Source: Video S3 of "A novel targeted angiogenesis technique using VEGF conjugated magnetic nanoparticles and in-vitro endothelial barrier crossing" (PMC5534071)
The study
The author couples vascular endothelial growth factor (VEGF) to magnetic nanoparticles about 200 nm across and tests in culture how human umbilical vein endothelial cells (HUVEC) respond to them. HUVEC spheroids are held between two collagen hydrogel layers in a microfluidic chip, with a nutrient layer on top. Particles are put in the lower gel, the upper gel, both gels, or neither.

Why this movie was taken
It is the condition with particles in both the upper and lower gel layers. One panel shows a 3D-rendered confocal Z-stack in a box, apparently green fluorescence merged with bright field. The particles were fluorescently tagged; the paper does not say exactly what the green reports here. Cells are seen in bright field. Printed calibration: 0.41 µm in x and y, 10 µm in z; volume about 409 x 409 x 200 µm. The methods give images every 30 min for 5 h, but no clock is printed and the movie has about 30 distinct frames, so its timing is unsure.

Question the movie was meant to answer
Does the spheroid change in shape or extent when particles are in both layers, and is there any preferred direction?

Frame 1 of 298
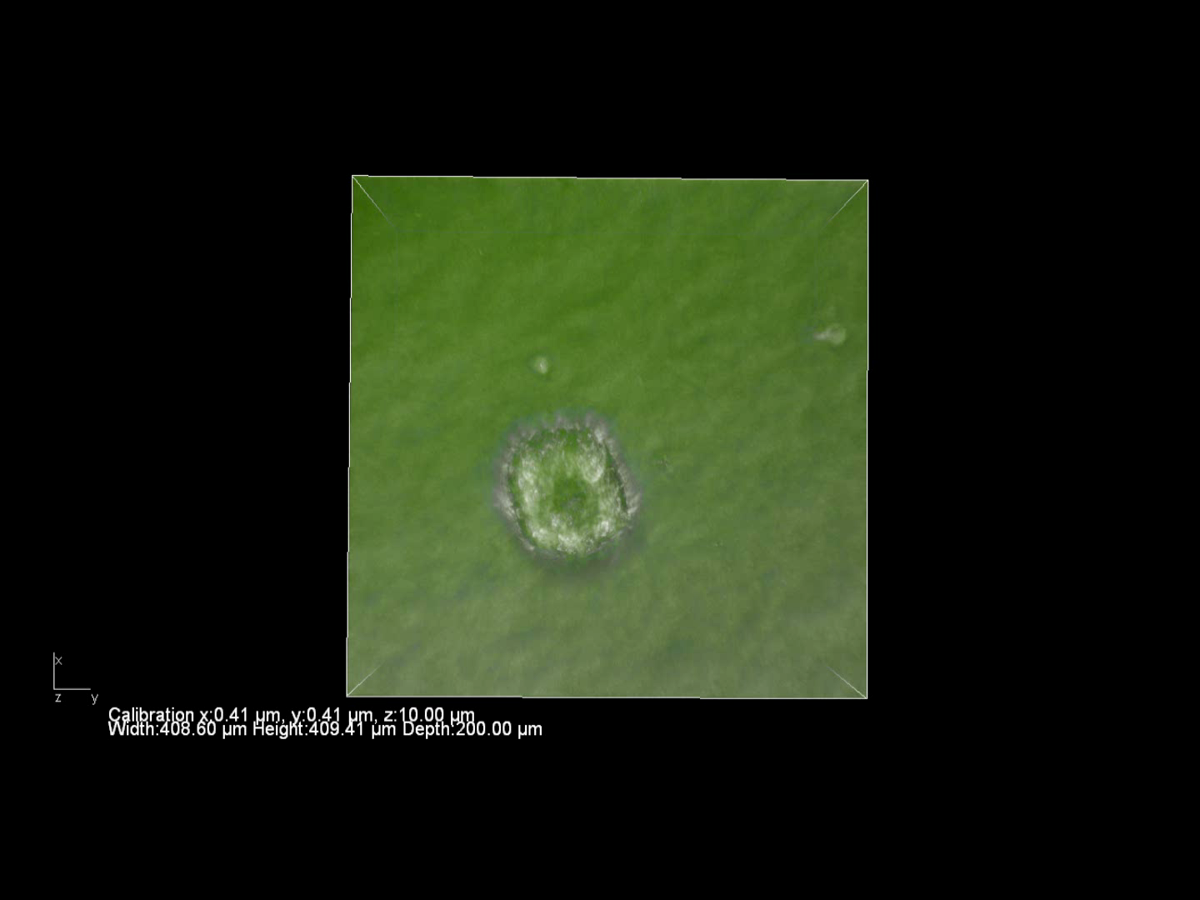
The endothelial cells here form a compact HUVEC spheroid, held together by cell-cell adhesions and sandwiched between two collagen gels carrying VEGF-coupled particles. From other work, VEGF activates VEGFR2 on endothelial cells. Some cells then become tip cells, which extend filopodia, pull on and degrade collagen, and lead stalk cells outward, while Dll4-Notch signalling restrains their neighbours. VEGF held on a particle can signal for longer than soluble VEGF and acts close to where it sits. With particles above and below, the spheroid should meet ligand from both sides, so the test is whether it spreads, sprouts or changes shape, and whether any direction is favoured.

At the start the spheroid is a single, slightly squared mass roughly 110–120 µm across, with no long sprout entering the gel. The short fringe around its margin could be protruding surface cells, but projecting the bright-field stack could also produce it. The pale ring inside it, around a darker centre, does not establish a lumen. Two small bodies lie apart from it, probably stray cells or fragments. Diffuse fluorescence fills the gel, as dispersed particles might, but individual 200 nm particles are not resolved and background could contribute. This near-axial view says little about vertical extension.

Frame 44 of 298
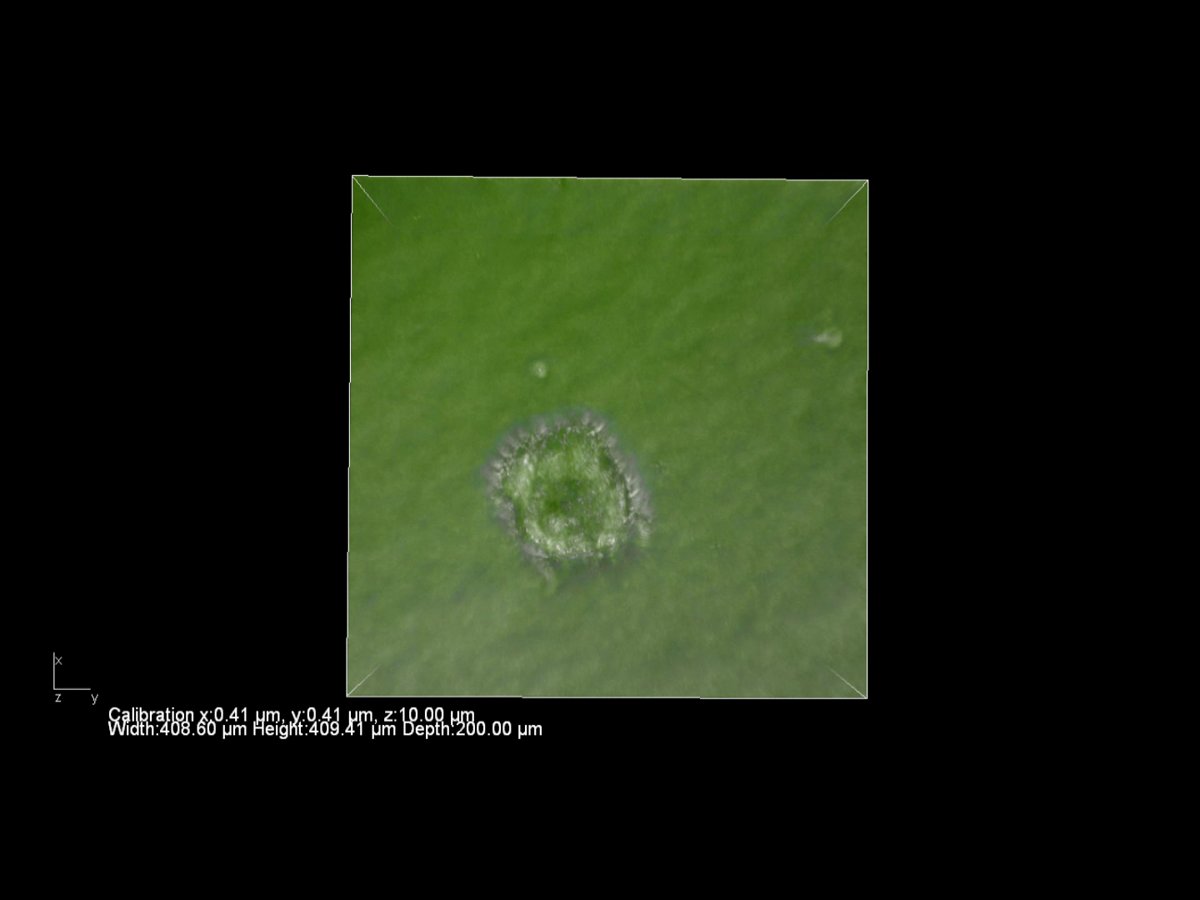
The spheroid's outer endothelial cells are starting to push into the collagen. The margin first becomes more ragged, then widens, taking the mass from about 118 to 135 µm across. Two finger-like processes now stand out: one reaching roughly 20–30 µm on the side facing away from the nearer stray body, and a shorter one on an adjacent flank. This favours reading the fringe as protruding cells, though projection may still add to it.

Protrusion probably comes from actin-driven extension and cell spreading against collagen through integrins. If the recording spans about 5 h, division could hardly contribute this early. The processes could be early tip cells answering VEGF, but spheroids in collagen also spread without added ligand, and this movie contains no control.

The stray bodies move only slightly, together, so drift does not explain the enlargement. Spreading occurs around most of the margin, with the longest processes on one side; preference between upper and lower gel cannot be judged from this view.

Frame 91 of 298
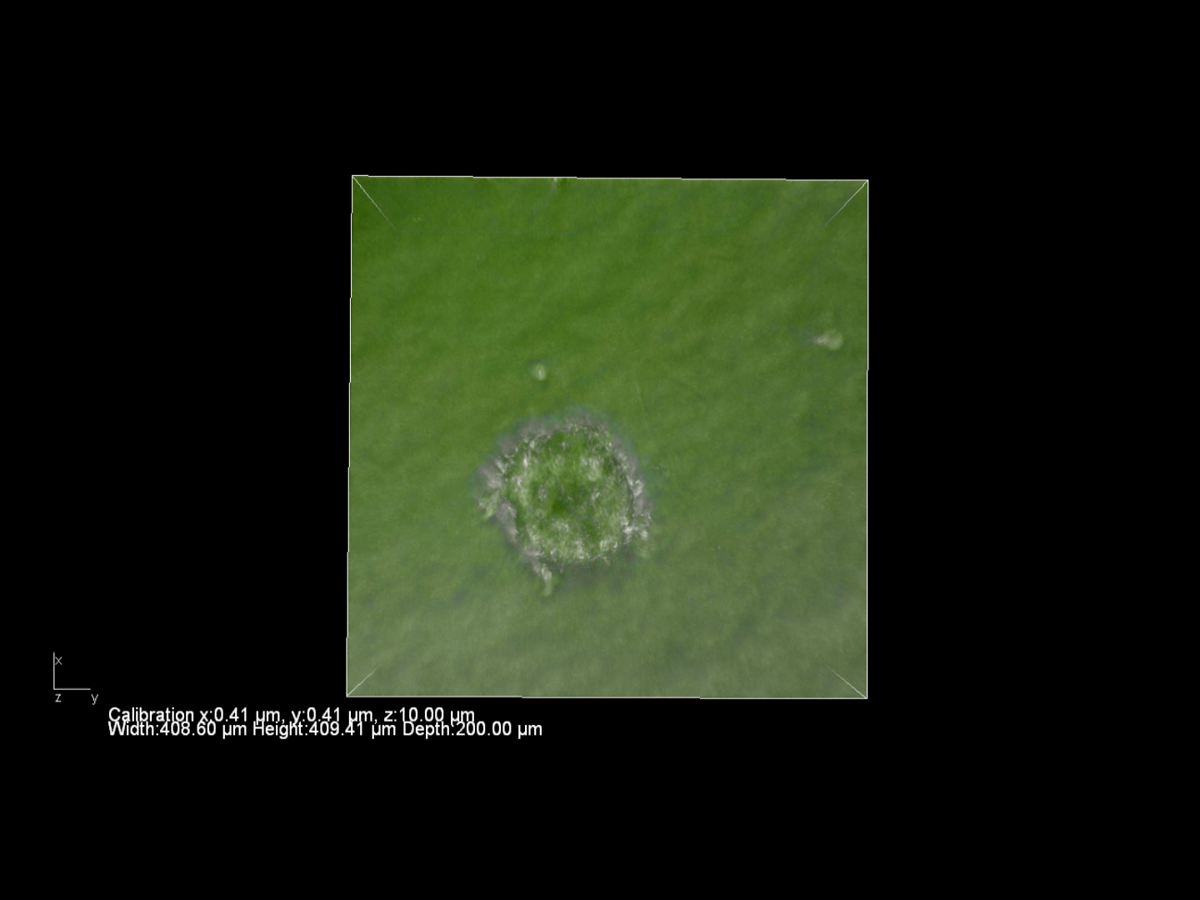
The spheroid is now remodelling its edge more than enlarging. Endothelial cells on the flank opposite the shorter process push out a new, lobed protrusion about 10 µm into the collagen, while overall width rises only slightly, to roughly 140 µm. The longest process looks thicker and better defined, but its tip gains almost nothing once the small shared shift of the stray bodies is allowed for. Cells around the shorter process become more rounded and clumped, while the fringe facing the nearer stray body looks smoother.

Protrusions probably extend, stall and retract as cells test their grip on collagen; thickening could mean more of a cell body moving into the process, though a focus change could also sharpen it. Tip-cell selection through Notch remains untested here.

The spheroid's mottled centre may reflect cells rearranging, but overlapping bright-field layers prevent tracing them. With protrusions now on three flanks, the case for one favoured in-plane direction weakens.

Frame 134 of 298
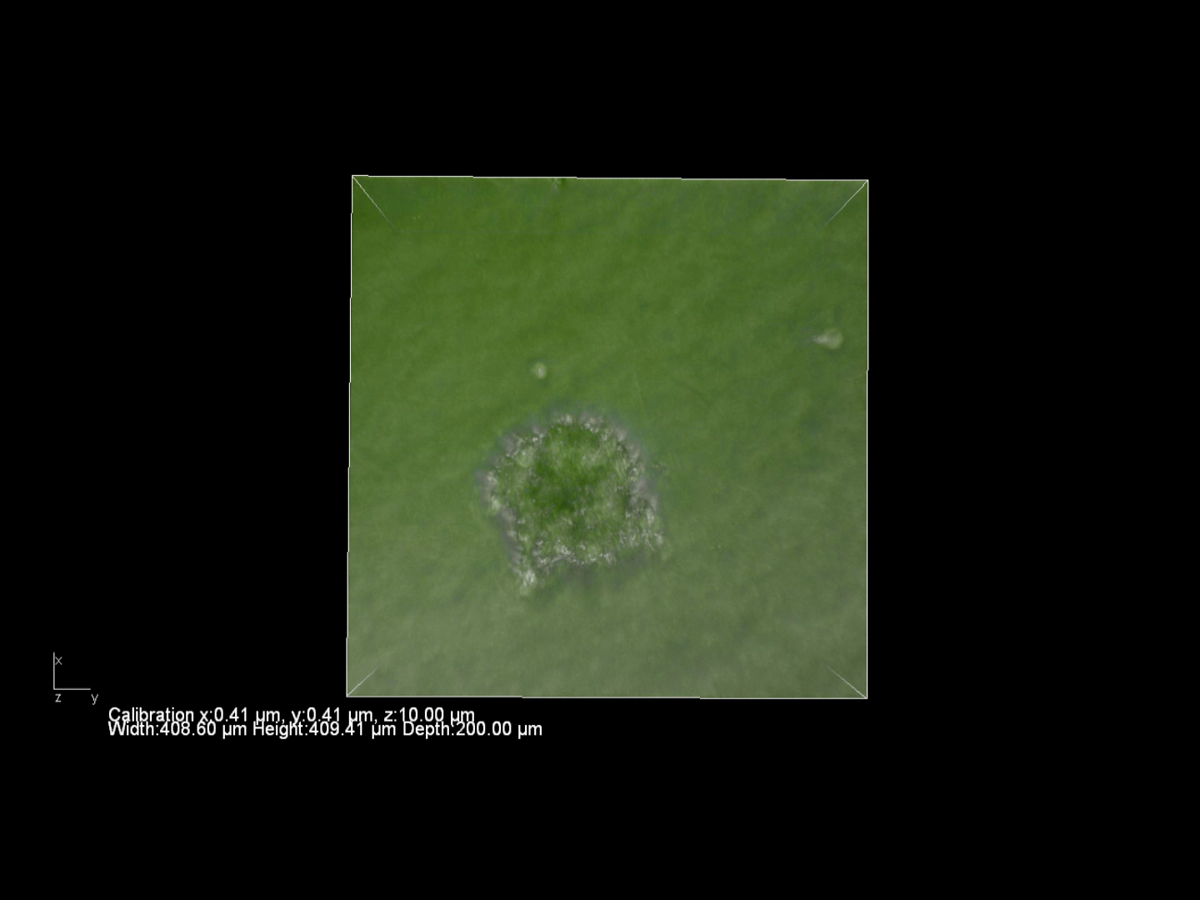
The endothelial cells have turned separate protrusions into a broader advance of the spheroid edge. The longest process first shortens, then becomes a wide wedge continuous with the mass. Its tip lies about 15 µm farther round toward the lobed flank and no deeper in the gel, so it either swung sideways or was replaced by a neighbour. The shorter process gains about 12 µm and broadens into a corner, and the margin beside it fills out, while the middle of the edge between these two corners hardly moves. Overall width rises only to about 150 µm, while the nearer stray body stays almost still.

Following cells have probably moved in behind the leaders, and cell-cell tension could keep the edge straight between two anchored corners.

The lobed protrusion on the opposite flank does not last: its cells round up into a knob that bulges several µm farther outward and then disappears. It could have been pulled back, detached or left focus.

The boundary between core and fringe fades, consistent with cells spreading outward, though overlapping layers could mimic this. Advance now favours the shorter-process corner and the flank running from it toward the stray-body side, but whether VEGF directs it is untested.

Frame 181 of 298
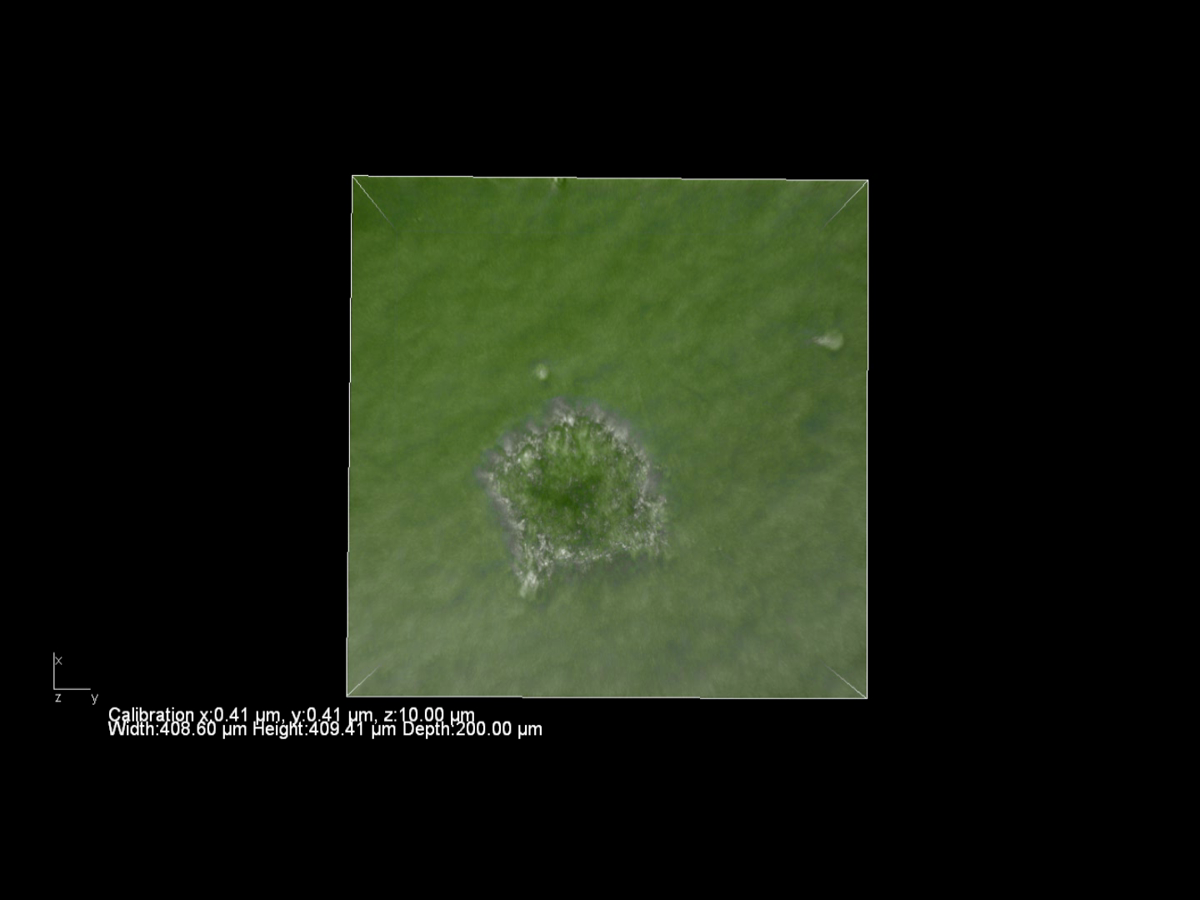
The endothelial cells have shifted their main advance to the flank facing the nearer stray body, previously the smoothest part of the edge. Cells there push out a blunt peak about 10 µm into the collagen. The stray body barely moves, so the gap between them narrows mainly because the spheroid grows toward it. The two opposite corners gain almost nothing, though the shorter-process corner carries more short spikes, and the spheroid becomes roughly pentagonal. The flank between that corner and the new peak edges outward by another 2–4 µm.

Radial streaks in the mass behind the new peak could be cells elongating and following their leaders, although overlapping layers or a focus change could also produce them. The pointed corners with straighter edges between them fit protruding cells anchored in collagen while contractile neighbours pull the margin taut.

The leading edge has therefore moved along the perimeter, away from the corners that led before. That would suit ligand on all sides, but also spreading without VEGF. Attraction to the stray body is possible but untested.

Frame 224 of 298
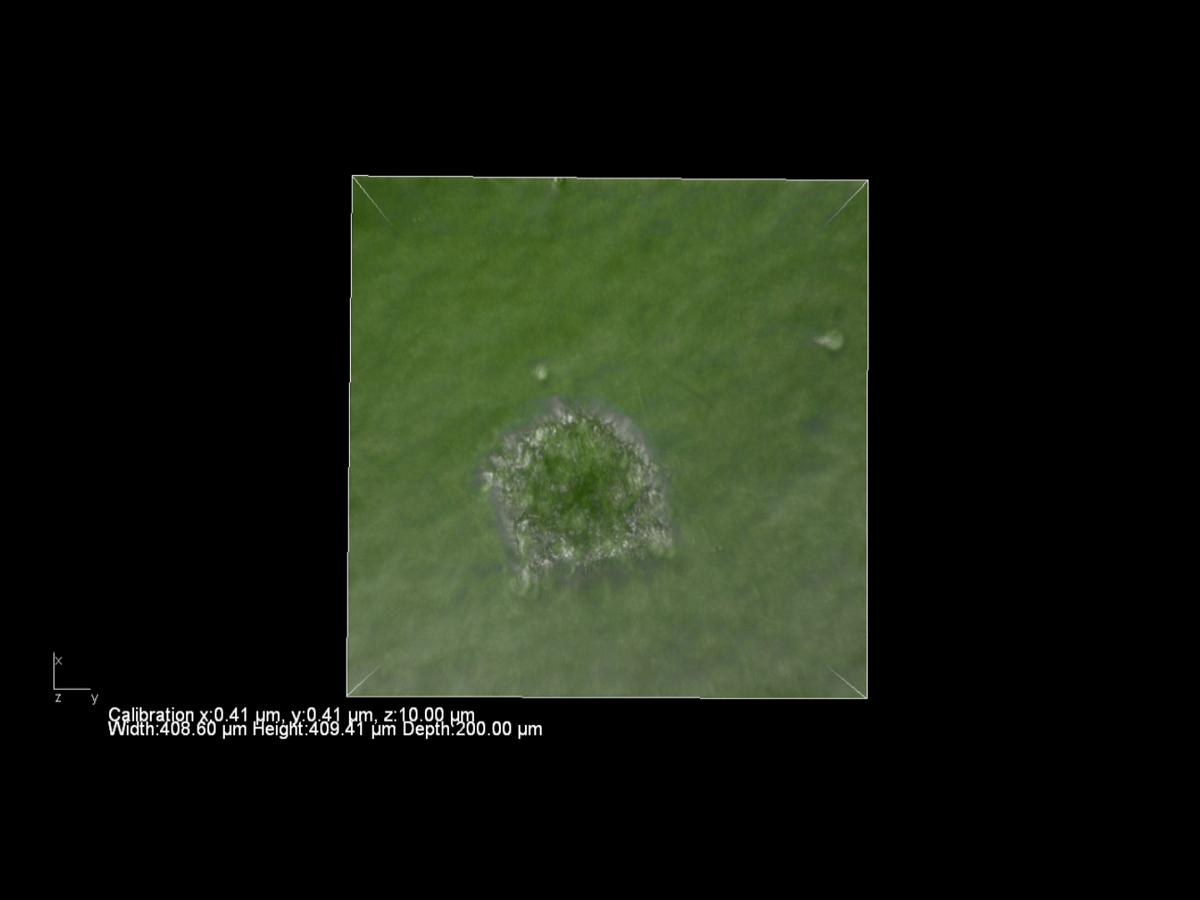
The endothelial cells are now mostly consolidating the footprint they have gained. The peak facing the nearer stray body holds its position, and the stray body stays still. The shorter-process corner gains perhaps 5 µm, and the flank between it and the peak creeps outward by a few µm more. At the long-process corner, the compact, sharp tip first frays into several short spikes, then becomes a paler, rounded lobe at about the same depth. Its cells may have flattened or swapped places at the front, though a focus change could also soften the tip. The corner on the flank that earlier carried the knob becomes blunter, and a pale rim widens between it and the long-process corner, as thin spreading cells might produce.

The radial streaks behind the peak largely break up into mottling, weakening my suggestion of a stable file of followers. The dark patch in the core also moves toward the shorter-process corner; it transmits less light rather than fluorescing more than the gel, so it may be where cells lie thickest, but it cannot be called cell migration.

Cells probably keep exchanging grips on collagen while tension from neighbours limits net advance. The slow, repeated gain on one flank hints at a weak in-plane bias, while vertical preference remains unresolved.

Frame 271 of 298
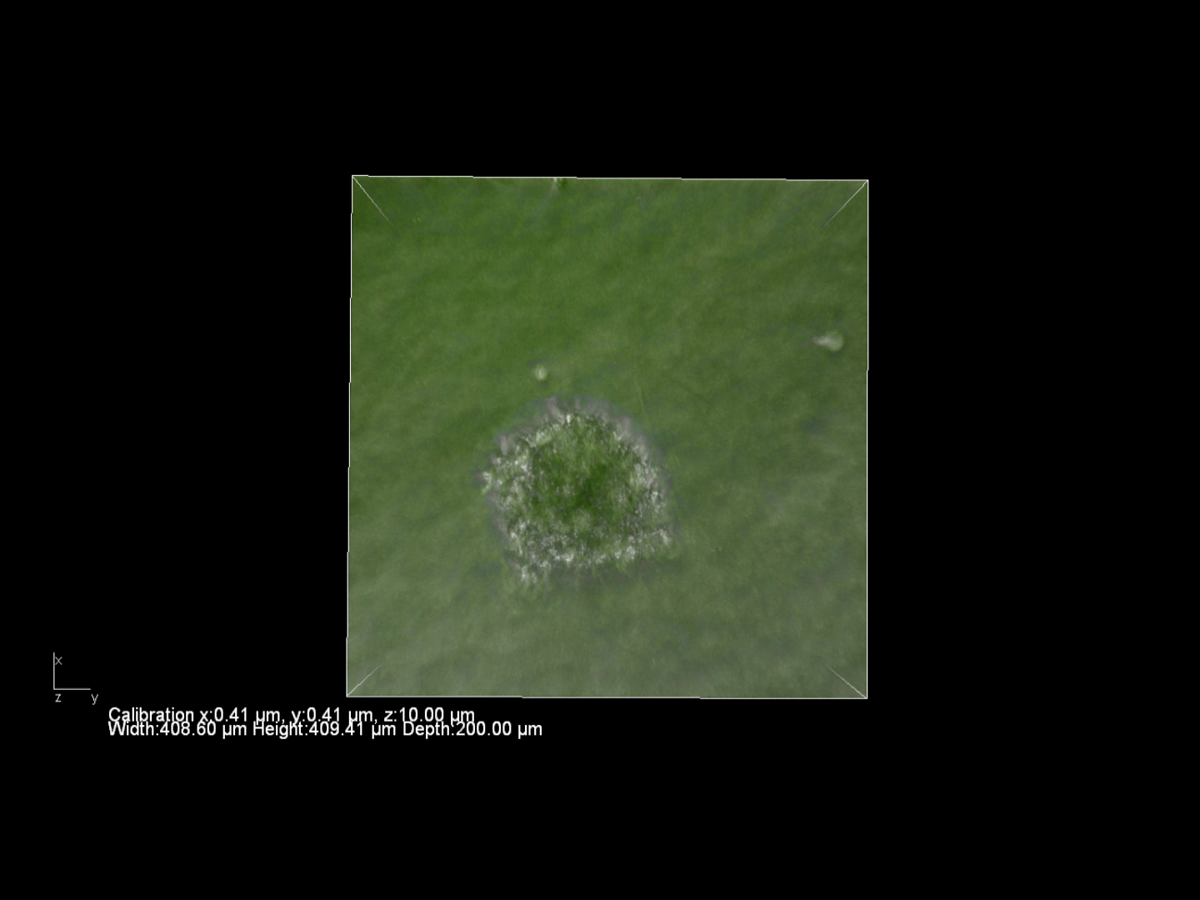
The endothelial cells keep remodelling the spheroid's edge, but its footprint now grows very slowly, at roughly 150 µm across. At the long-process corner, the rounded lobe becomes a cluster of short spikes reaching about the same depth. The smooth pale rim between this corner and the flank that earlier carried the knob narrows and breaks into mottling. My suggestion of thin cells spreading there therefore describes, at most, a temporary state; they may have contracted or been overlapped by thicker neighbours, though a focus change could look similar.

On the flank facing the nearer stray body, the peak broadens sideways into a cap edged with short radial spikes, without getting clearly closer to that body. This gives no support for attraction to it.

Probably many edge cells protrude while adhesion and contractility limit net advance, so no spike becomes a long sprout. The spreading remains broad, with the flank beside the shorter-process corner still the one that has gained most, but neither its dependence on VEGF nor vertical direction can be judged here.

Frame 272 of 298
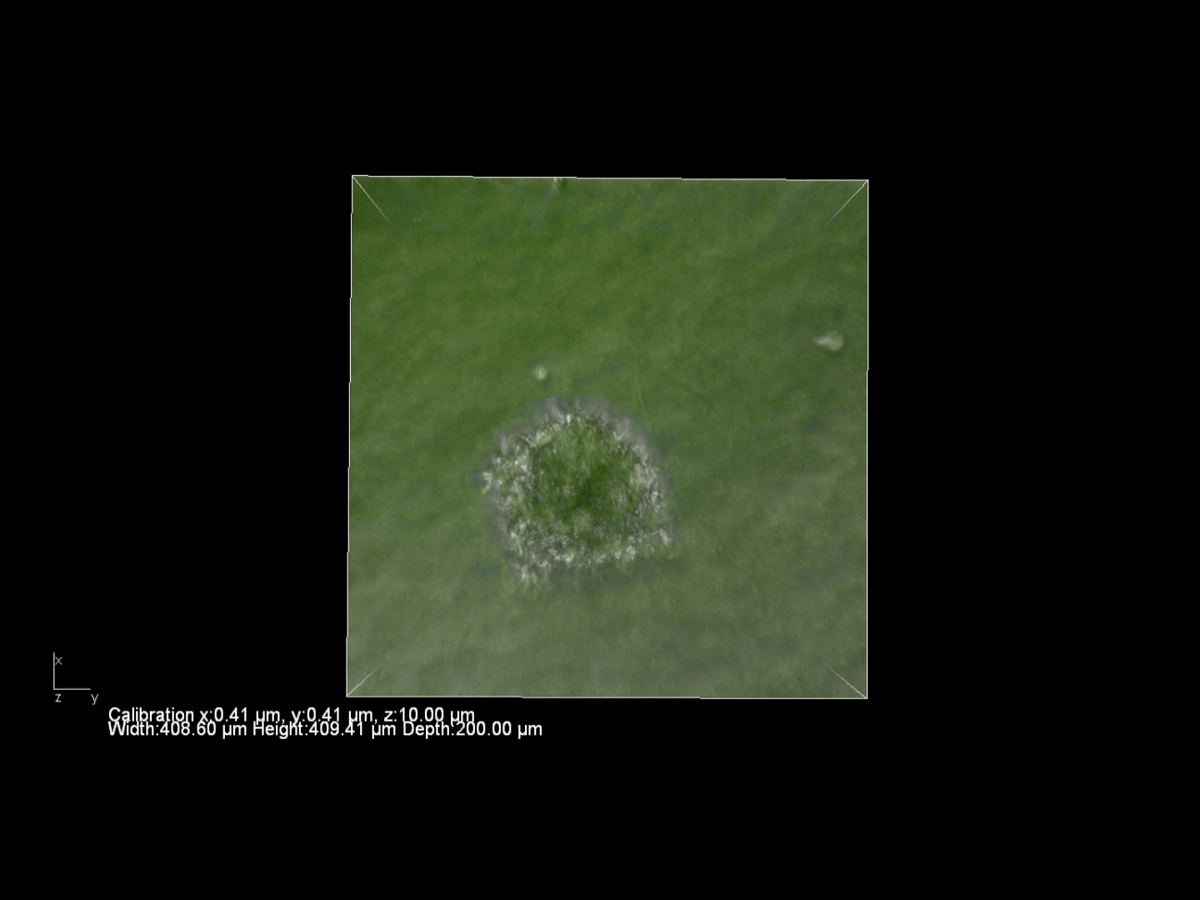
The endothelial cells show no detectable change here: the spiked cap facing the nearer stray body, the cluster of spikes at the long-process corner, the shorter-process corner and the mottled core all keep their shape and position. Each recorded image is held for about 30 frames, and this pair lies inside one hold, so the stillness says nothing about whether the cells have stopped moving. That hold would match one image every 30 min, which puts this pair about 4.5 h into the recording. Filopodia and adhesions usually turn over within minutes in other endothelial cultures, and that could continue unseen between recorded images.

The slow growth near 150 µm rests on comparing different recorded images, and this pair neither strengthens nor weakens it.

